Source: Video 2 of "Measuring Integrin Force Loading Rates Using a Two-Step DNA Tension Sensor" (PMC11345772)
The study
The authors build a DNA probe carrying the integrin ligand cRGD and place it sparsely on glass under living NIH-3T3 fibroblasts, so that pulls by single integrins can be seen by fluorescence. A pull above 4.7 pN unfolds the probe's hairpin and turns on the donor dye (Cy3B). A pull above 47 pN shears off the ligand strand, giving FRET signal (Atto647N) and dimmer donor.

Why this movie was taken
It shows the detected events of one untreated cell (cell #1) alongside the raw single-molecule traces. Left: reflection interference contrast (RICM) time-lapse of the cell-glass contact, with frame number and running event count; circles mark detected shearing events. Right: normalized two-channel (donor and FRET) traces of single molecules. Cells had spread for 25 min before imaging at one frame per 10 s. The right axis is labelled frame count, but its values seem closer to minutes. Side axes appear to be pixels; no scale bar.

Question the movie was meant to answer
Where and when do single integrins under this cell shear probes, and what do the individual traces look like?

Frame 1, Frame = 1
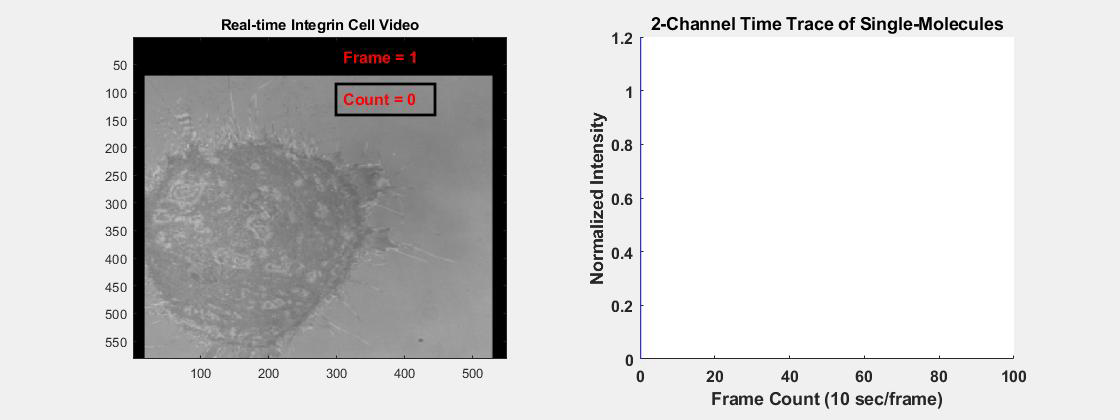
This NIH-3T3 fibroblast holds the glass through integrins, transmembrane receptors that bind the probe's cRGD outside the cell and, as known from other work, couple through talin and vinculin to actin inside. Actin polymerization pushes the edge outward, while retrograde flow and myosin II pull the bound integrins inward, loading each bond until it releases, the clutch slips or the ligand gives way. The sparse probes test single links in that chain: a pull above 4.7 pN opens the hairpin, and one above 47 pN shears off the ligand strand. The delay between these two steps should reveal how fast force builds.

After 25 minutes of spreading, the cell already has a broad, roughly round adhesive footprint. Interference darkens most of its underside, meaning the membrane lies close to the glass, while scattered brighter patches probably mark membrane held slightly higher. The outline is not uniform: two small, dark lobes extend from one flank in close contact, and thin fibres radiate beyond the edge. These are probably filopodia, though retraction fibres would look similar in a single frame. RICM shows contact, not force, so where integrins pull is still unknown. The count is zero and no traces are drawn: no shearing has been registered yet.

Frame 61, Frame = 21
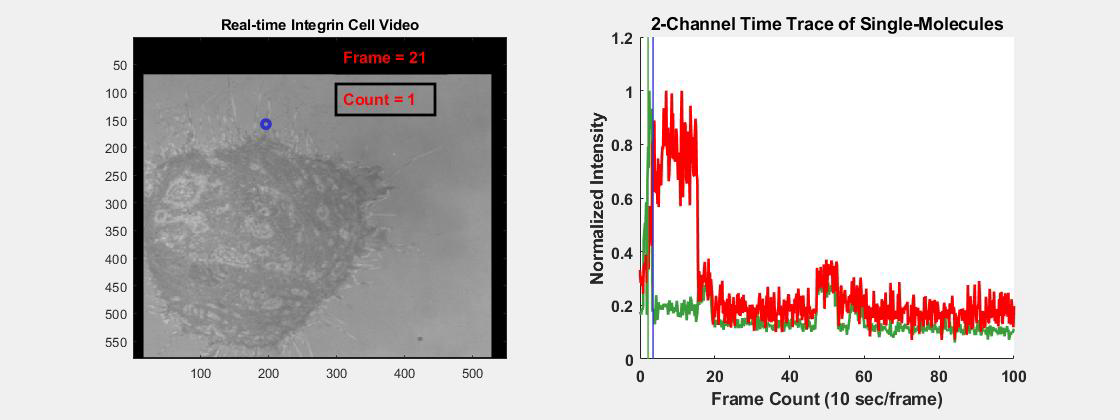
A single integrin linkage near the edge has now pulled its probe past both force thresholds, the first shearing event detected under this cell. It lies just beyond the dense footprint, among the thin protrusions, so the integrin was probably loaded through a filopodium or fine edge extension. Cy3B climbs as the hairpin opens, then collapses as FRET rises, the exchange expected when the ligand strand shears. The two markers are about 1.5 axis units apart; if these are minutes, force rose from 4.7 to 47 pN in roughly 90 s, averaging about 0.5 pN/s. Slow actomyosin pulling on a lasting bond would fit.

The plotted trace already runs past the present moment: FRET later falls in one step without strong Cy3B recovery, suggesting donor bleaching or probe loss rather than renewed pulling.

Meanwhile the side lobes reshape into a spiky margin, and brighter patches expand underneath, so the cell is probably remodelling its contacts as it pulls.

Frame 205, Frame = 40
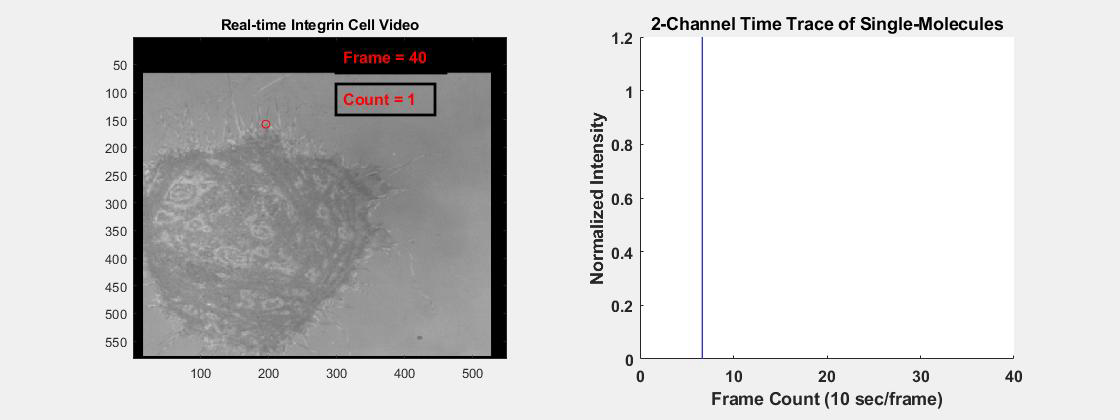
No further integrin linkage is detected shearing its probe over the next 190 s, so the count stays at one. A companion recording of this same cell, which counts hairpins that open and close again without shearing, also logs none here, so weaker pulls are rarely caught too at this stage. Neither count means the cell has stopped pulling: the probes are sparse, and bonds may let go below either threshold. Rare shearing would fit a clutch in which most linkages release before reaching high force, though one event is too few to judge.

The cell keeps reorganizing its adhesive underside. Fine dark streaks become clearer along the flank below the side lobes, possibly adhesions or membrane drawn close along actin bundles, while ring-like bright patches persist inside. At the first event, the margin grows outward into a short dark point that reaches almost to the sheared probe, among thin fibres that extend farther. Membrane is therefore probably advancing between anchored filopodia there, so the integrin that pulled was holding ground the cell is now occupying.

The time cursor reads about 6.7 at frame 40, confirming that the axis is in minutes and supporting the earlier loading-time estimate.

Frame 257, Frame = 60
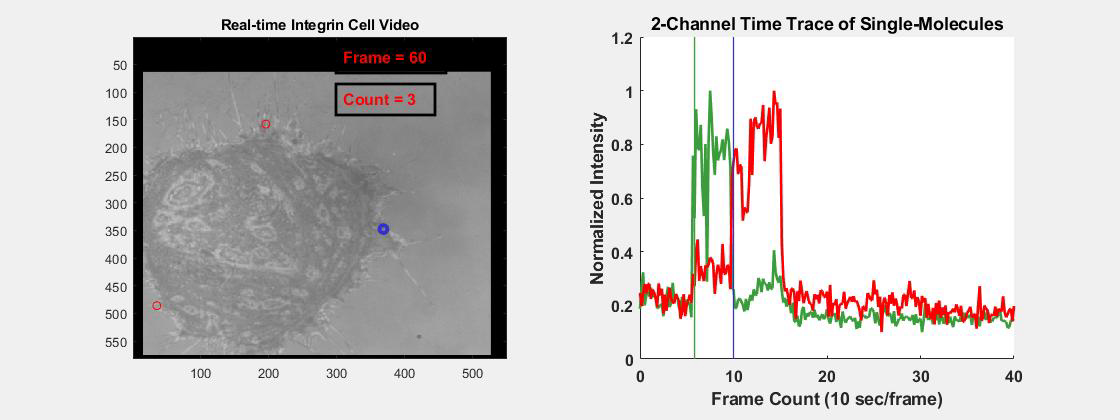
Two more integrin linkages have pulled their probes past 47 pN, one at frame 42 and one at frame 60, so the count is now three. All three sites lie at or just beyond the cell margin: the second at the lower periphery, the third on the flank of the former side lobes, beside a thin extension. High single-integrin force therefore seems to favour the edge, although three events remain few.

Cy3B shows that both hairpins opened about 4.2 min before shearing, during the earlier quiet stretch, so integrins were already pulling then. If loading was continuous, it averaged about 0.17 pN/s, slower than the first event.

Pulling may not be steady, however. The second probe's Cy3B flashes on and off before its marked opening, and the third's dips partway, suggesting brief unloading and hairpin refolding, or dye blinking. If refolding occurred, the final ramp was faster than that average. The third probe's FRET later drops in one step without Cy3B recovery, again fitting donor bleaching or probe loss.

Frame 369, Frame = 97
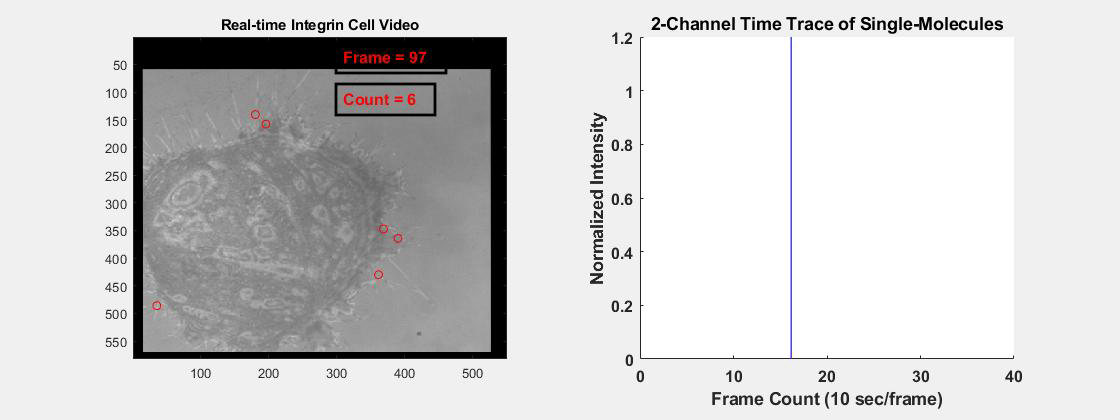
Three more integrin linkages have sheared their probes, at frames 74, 84 and 95, bringing the count to six. All lie at or just outside the edge of the dense footprint among thin fibres: two on the flank near the third event, one beside the first. The cell thus seems to build its highest single-integrin forces at certain stretches of its periphery, probably where filopodia or retraction fibres stay anchored while actomyosin pulls inward. None has been detected under the broad interior, although close contact persists there.

Loading was faster again: the fourth probe went from hairpin opening to shearing in about 40 s (roughly 1 pN/s), the fifth in about 90 s (0.5 pN/s), and the sixth in only about 30 s (1.3 pN/s). Loading therefore varies several-fold within one cell.

In the fourth and sixth traces, FRET later falls as Cy3B recovers, fully in one and partly in the other, and Cy3B is then lost as well: probably acceptor and then donor bleaching after the integrin let go. The fifth's FRET flickers strongly after shearing, perhaps from acceptor blinking or changes in the remaining probe's conformation.

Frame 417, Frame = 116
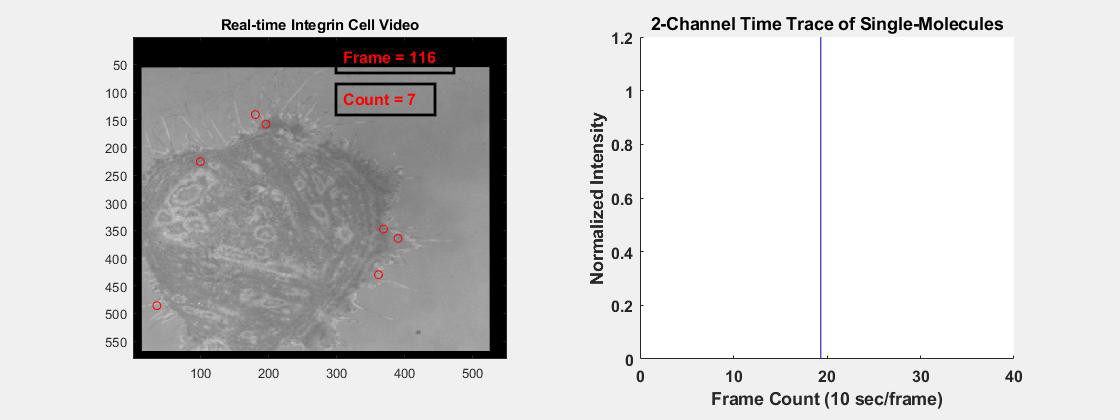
A seventh integrin linkage has sheared its probe, at about frame 115, on a stretch of the cell's margin with no earlier events. It sits on the rim of the dense footprint itself, not out among the fibres, so strong single-integrin pulling probably also occurs where the cell body meets the glass, perhaps in young adhesions at the edge. The broad interior still shows none, and the footprint is largely unchanged.

Cy3B shows that this hairpin opened about 2 min earlier, while the count stood still; continuous loading would average roughly 0.34 pN/s, within the range seen before. Partway, Cy3B falls to about half, which could mean partial donor bleaching, intermittent refolding or a second probe in the spot. Early FRET rises and falls with Cy3B, probably bleed-through, whereas true shearing reverses them.

Much later in the plotted trace, both signals jump together, fitting another nearby hairpin opening better than acceptor bleaching.

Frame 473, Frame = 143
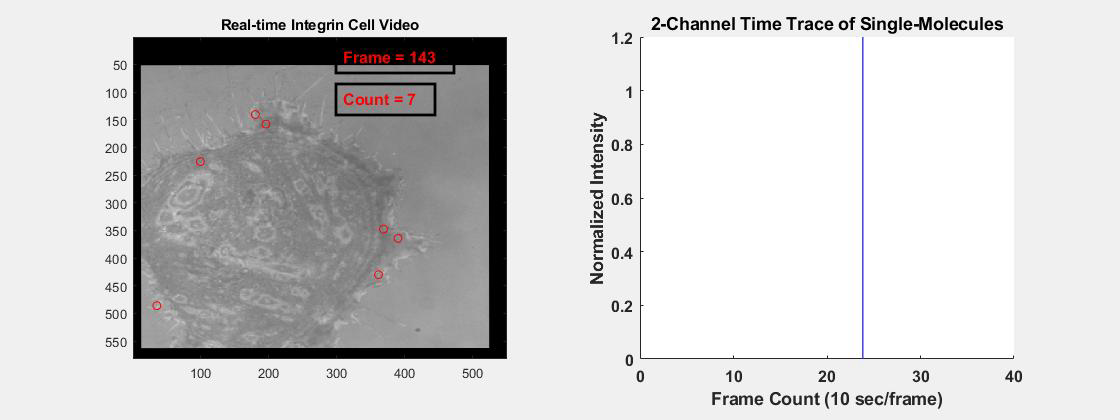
No integrin linkage is detected shearing its probe over these 4.5 minutes, so the count stays at seven. At the average so far, about one event every 3 to 4 minutes, such a gap could easily arise by chance. The cell has not relaxed: a companion count of this same cell logs 27 hairpins opening and closing again during the gap, more than the 18 in all the time before. Integrins are therefore pulling on more probes, but these bonds let go below 47 pN.

The cell meanwhile pushes its margin outward beside earlier shear sites. At the upper two, a lobe with a bright, spiky rim spreads out among the fibres, and on the side flank a small fringed protrusion extends past the third and fifth sites, probably as actin polymerization fills in between filopodia already holding the glass. Above it, a spiky stretch becomes a darker, pointed corner, so membrane there has come closer to the glass.

Curved bands run parallel to this flank throughout, possibly membrane following peripheral actin bundles that carry tension between anchored corners. Inside, the ring-like patches mostly persist, probably as stable domes of raised membrane between closer contacts.

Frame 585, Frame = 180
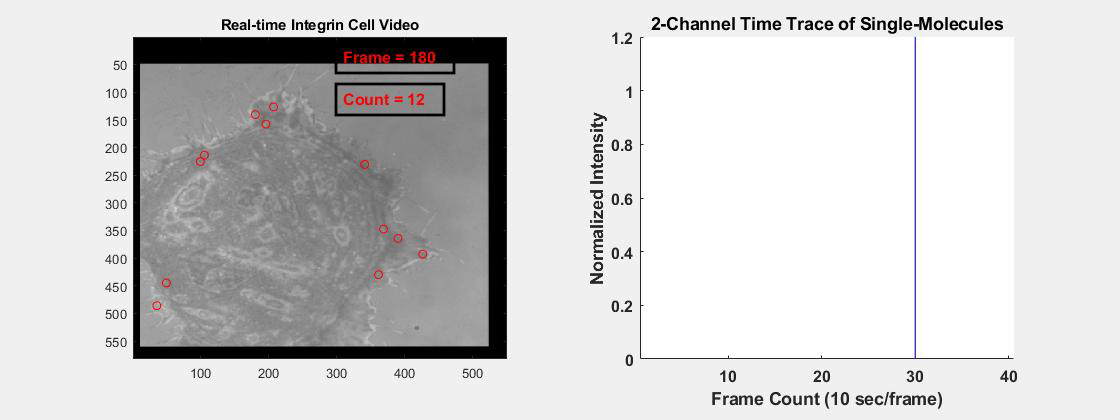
Five more integrin linkages have sheared their probes in about six minutes, raising the count to twelve. The earlier quiet gap was therefore not a lasting loss of traction. Shearing is now more frequent than the previous average, but so few events could still cluster by chance.

The cell again concentrates these high forces at its margin, much of which is advancing. The side protrusion lengthens into a tapered point, with one shear site far out on it, and the upper lobe spreads around another. Two sites lie near earlier ones on the opposite side, while the tenth sits by the recently formed pointed corner. That hairpin opened after the corner appeared, fitting the idea that new corners become anchors for peripheral actin tension. The broad interior still shows no shearing.

In the four traces plotted, hairpin opening to shearing took about 3.9, 1.5, 2.6 and 3.7 min, averaging roughly 0.18 to 0.46 pN/s if loading was continuous. Two linkages sheared together at frame 178 and only one of their traces is shown. Before its sustained opening, the tenth probe shows brief Cy3B bursts, probably short pulls that released before one bond held. The ninth's much later FRET loss with Cy3B gain fits acceptor bleaching, although a preceding FRET spike suggests another probe nearby.

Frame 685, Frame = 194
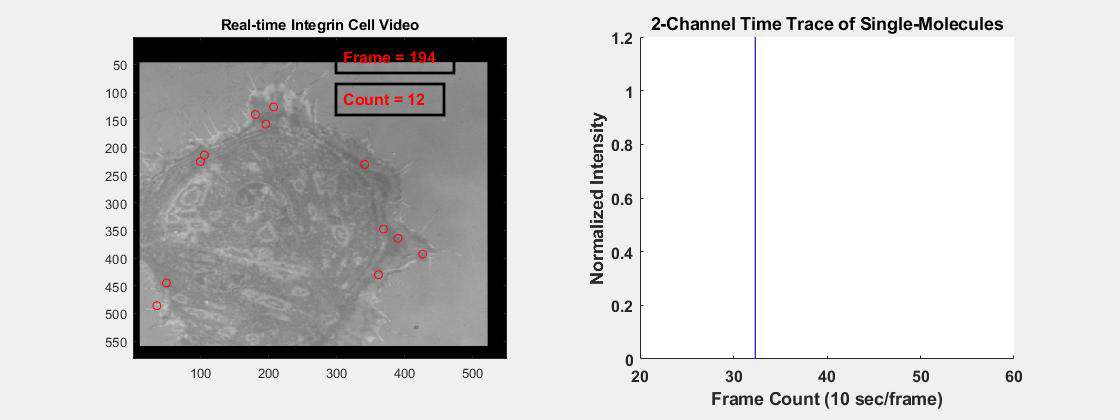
No further integrin linkage is detected shearing its probe over these 140 s, so the count stays at twelve. With about one event every 2.5 min so far, a gap this long would occur by chance roughly four times in ten, so it gives no sign that the cell has relaxed. A companion count of this same cell agrees: 34 hairpins open and close again during the gap, somewhat faster than over the preceding six minutes, so integrins keep pulling above 4.7 pN while none is seen reaching 47 pN.

The fibroblast largely keeps its shape. The tapered side protrusion and the pointed corner persist, joined by a flank that still carries curved bands parallel to the edge, consistent with peripheral actin holding steady tension between anchored corners. The upper lobe, where three shear sites cluster, pushes farther out and widens. Its bright, spiked rim suggests leading membrane held slightly off the glass, as at a ruffling or newly extending edge, while darker patches behind it are in close contact. New margin is thus forming beyond probes that have already been sheared. The interior's raised patches mostly stay in place.

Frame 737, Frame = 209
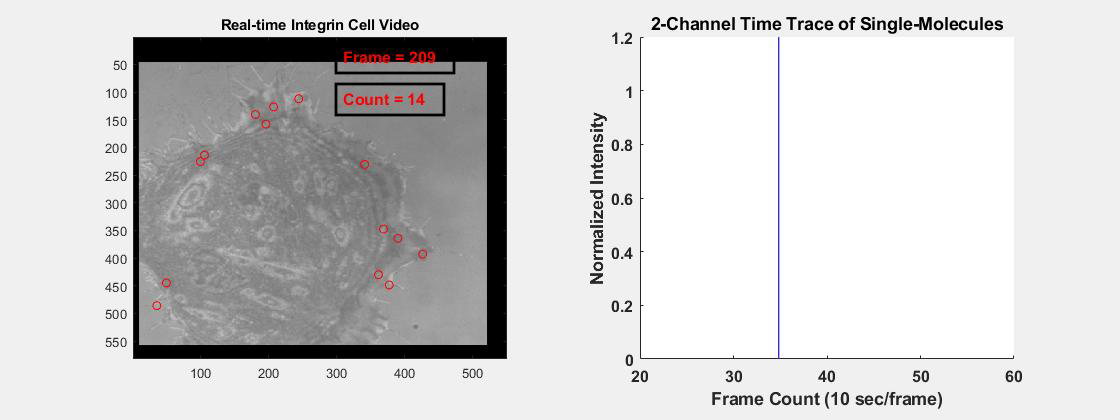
Two more integrin linkages have sheared their probes, at frames 195 and 208, bringing the count to fourteen. Both hairpins had opened before frame 195, so the preceding quiet gap hid integrins already pulling above 4.7 pN. From opening to shearing took about 1.5 and 2.6 min, averaging roughly 0.46 and 0.28 pN/s if loading was continuous, within the usual range.

The cell again reuses favoured edges: one site is among the fibres of the upper lobe, the other just below the tapered protrusion, beside an earlier one. The lobe has kept extending, and its newest shear site lies near its outer rim, so integrins there evidently take high load soon after membrane arrives. Between the pointed corner and the protrusion, a dark rim bulges outward, probably a small lamellipodium filling in.

Later in the fourteenth trace, Cy3B jumps for about 1.5 min and FRET rises with it. Acceptor blinking would lower FRET, so a neighbouring hairpin probably opened and refolded: a pull that let go before shearing.

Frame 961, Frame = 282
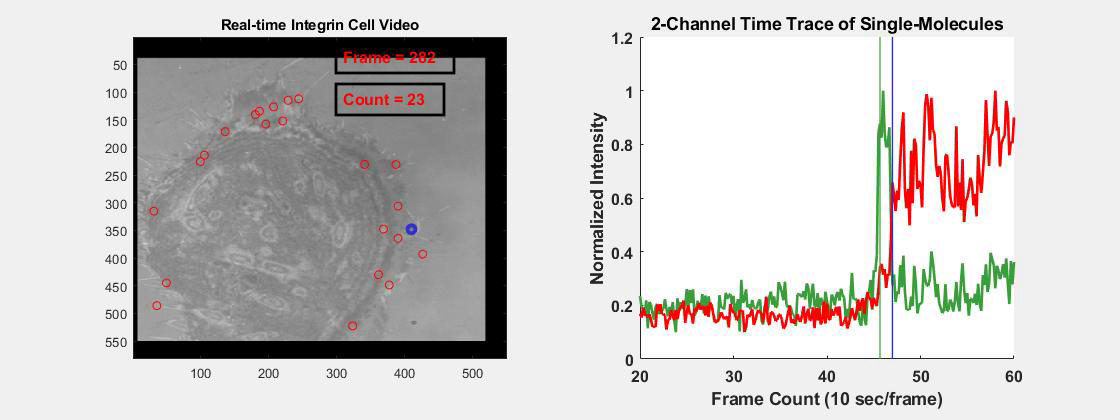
Integrin linkages are shearing probes more often: nine new events in about 12 min raise the count to 23. The earlier average predicts about five, so traction may be rising as the cell spreads, but chance remains plausible.

Every new site lies near the margin: four in or beside the upper lobe, three along the flank between the pointed corner and the tapered protrusion, one low on the periphery and one on the opposite side. The upper lobe keeps advancing and part of it darkens into close contact, and the flank below the corner fills outward, with two shear sites near its new edge. Advancing margins thus take high load. The tapered protrusion does the reverse: it withdraws to the flank, leaving its outer shear site beyond the footprint among thin fibres, probably retraction fibres, and the last event falls on this shrinking stretch. Concentric bands behind the margin fit actomyosin arcs.

The nine probes took about 0.5 to 5 min from hairpin opening to shearing, roughly 1.4 to 0.14 pN/s if loading was continuous. The 21st opened briefly beforehand, probably in failed pulls. The 17th already showed high FRET before its marked opening, so its apparent 3.4 min delay could instead be acceptor blinking on an already sheared probe.

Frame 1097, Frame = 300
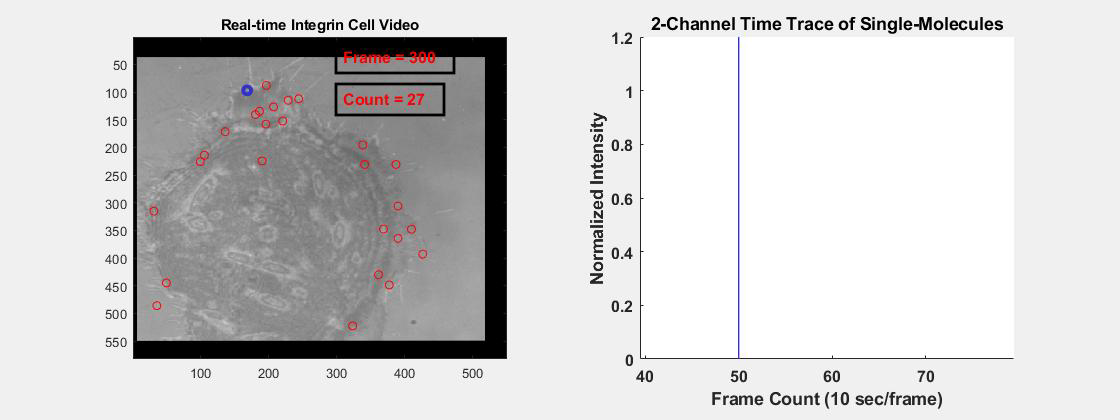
Integrin linkages shear four more probes in three minutes, at frames 284, 289 (two) and 300, for a count of 27. Only seven fell in the first 143 frames and 20 since, so chance is now a weaker explanation than rising traction or the spreading edge reaching fresh probes. A companion count of this same cell's reversible openings rises too, from about 2 per minute before frame 143 to about 14 per minute since. Integrins are therefore engaging more probes overall, not just carrying a larger share to 47 pN.

Three sites again ring the margin, two in the upper lobe and one above the earlier sites near the pointed corner. The fourth lies inside the dense footprint, behind the concentric bands: the first interior shearing. It may be an adhesion left behind as the edge advanced, still pulled by actomyosin, though one spot could be a misassigned signal.

Two traces show hairpin opening to shearing in about 1.5 and 1.3 min (roughly 0.46 and 0.54 pN/s), within the usual range. The second follows brief Cy3B bursts, probably failed pulls, and its later FRET loss with Cy3B gain fits acceptor bleaching. The last event's trace is not drawn yet.

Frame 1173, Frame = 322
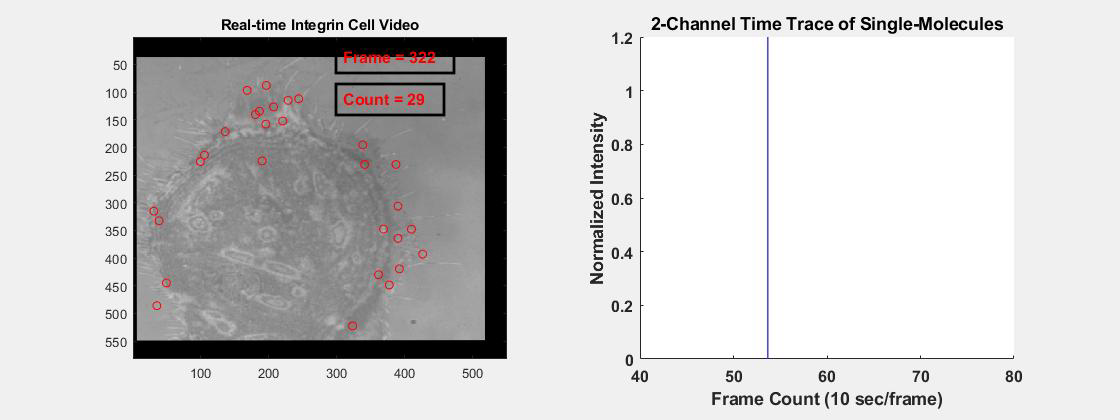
Integrin linkages shear two more probes at the margin, at frames 313 and 320, for a count of 29. Two events in 3.7 minutes roughly match the recent pace, so traction shows no clear change.

The cell again reuses favoured edges: one site lies beside an earlier one on the flank opposite the tapered protrusion's old position, the other among those just below it. The interior event remains the only one. Most of the footprint holds, but the upper lobe's dark, close contact begins to fade and the cell body's edge behind it starts to shift inward, so the lobe is probably letting go of the glass between its anchors.

The trace of the lobe's latest event, at frame 300, now appears: its Cy3B bursts briefly, then stays up for about 2.2 min before shearing (0.32 pN/s). The two new probes took about 2.4 min each, roughly 0.3 pN/s if loading was continuous. Similar loading on opposite flanks would fit a shared actomyosin drive, though so few bonds cannot establish that.

After the 28th shearing, Cy3B and FRET later step up together, possibly a neighbouring probe or altered dye environment. In the 29th, FRET falls as Cy3B partly recovers, then Cy3B drops too: probably acceptor and then donor bleaching, as expected for a single probe.

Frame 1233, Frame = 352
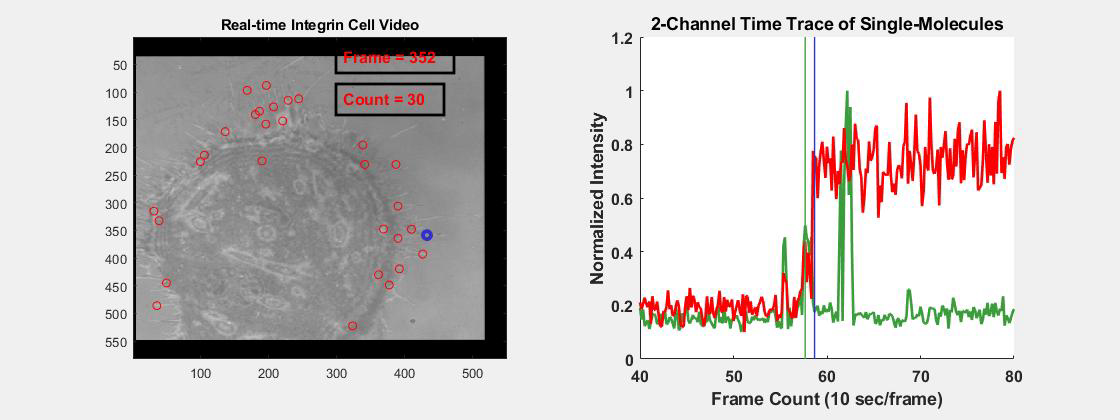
One more integrin linkage shears its probe, near frame 352 and after about five minutes without a detected event, for a count of 30. The site lies well outside the dense footprint, slightly farther out than its neighbours where the tapered protrusion used to reach. The bond was therefore probably held by a thin extension, most likely a retraction fibre left by that protrusion, that passes actomyosin tension outward.

Cy3B marks hairpin opening about 1 min before shearing, so continuous loading would average roughly 0.7 pN/s, among the faster events. A short Cy3B burst some 2 min before the opening was probably a pull that let go. About 3.5 min after shearing, Cy3B flashes again while FRET stays high. Acceptor blinking would lower FRET, so a neighbouring hairpin probably opened and refolded.

The cell meanwhile withdraws its upper lobe: the dark, close contact there disappears and the body's edge moves inward, leaving shear sites outside it among long thin fibres. Elsewhere the footprint and its concentric bands hold. The recent pace predicts three or four events here, so one only weakly hints at slowing. A companion count of this same cell logs 61 reversible openings meanwhile, close to its usual rate, so pulling above 4.7 pN continues.

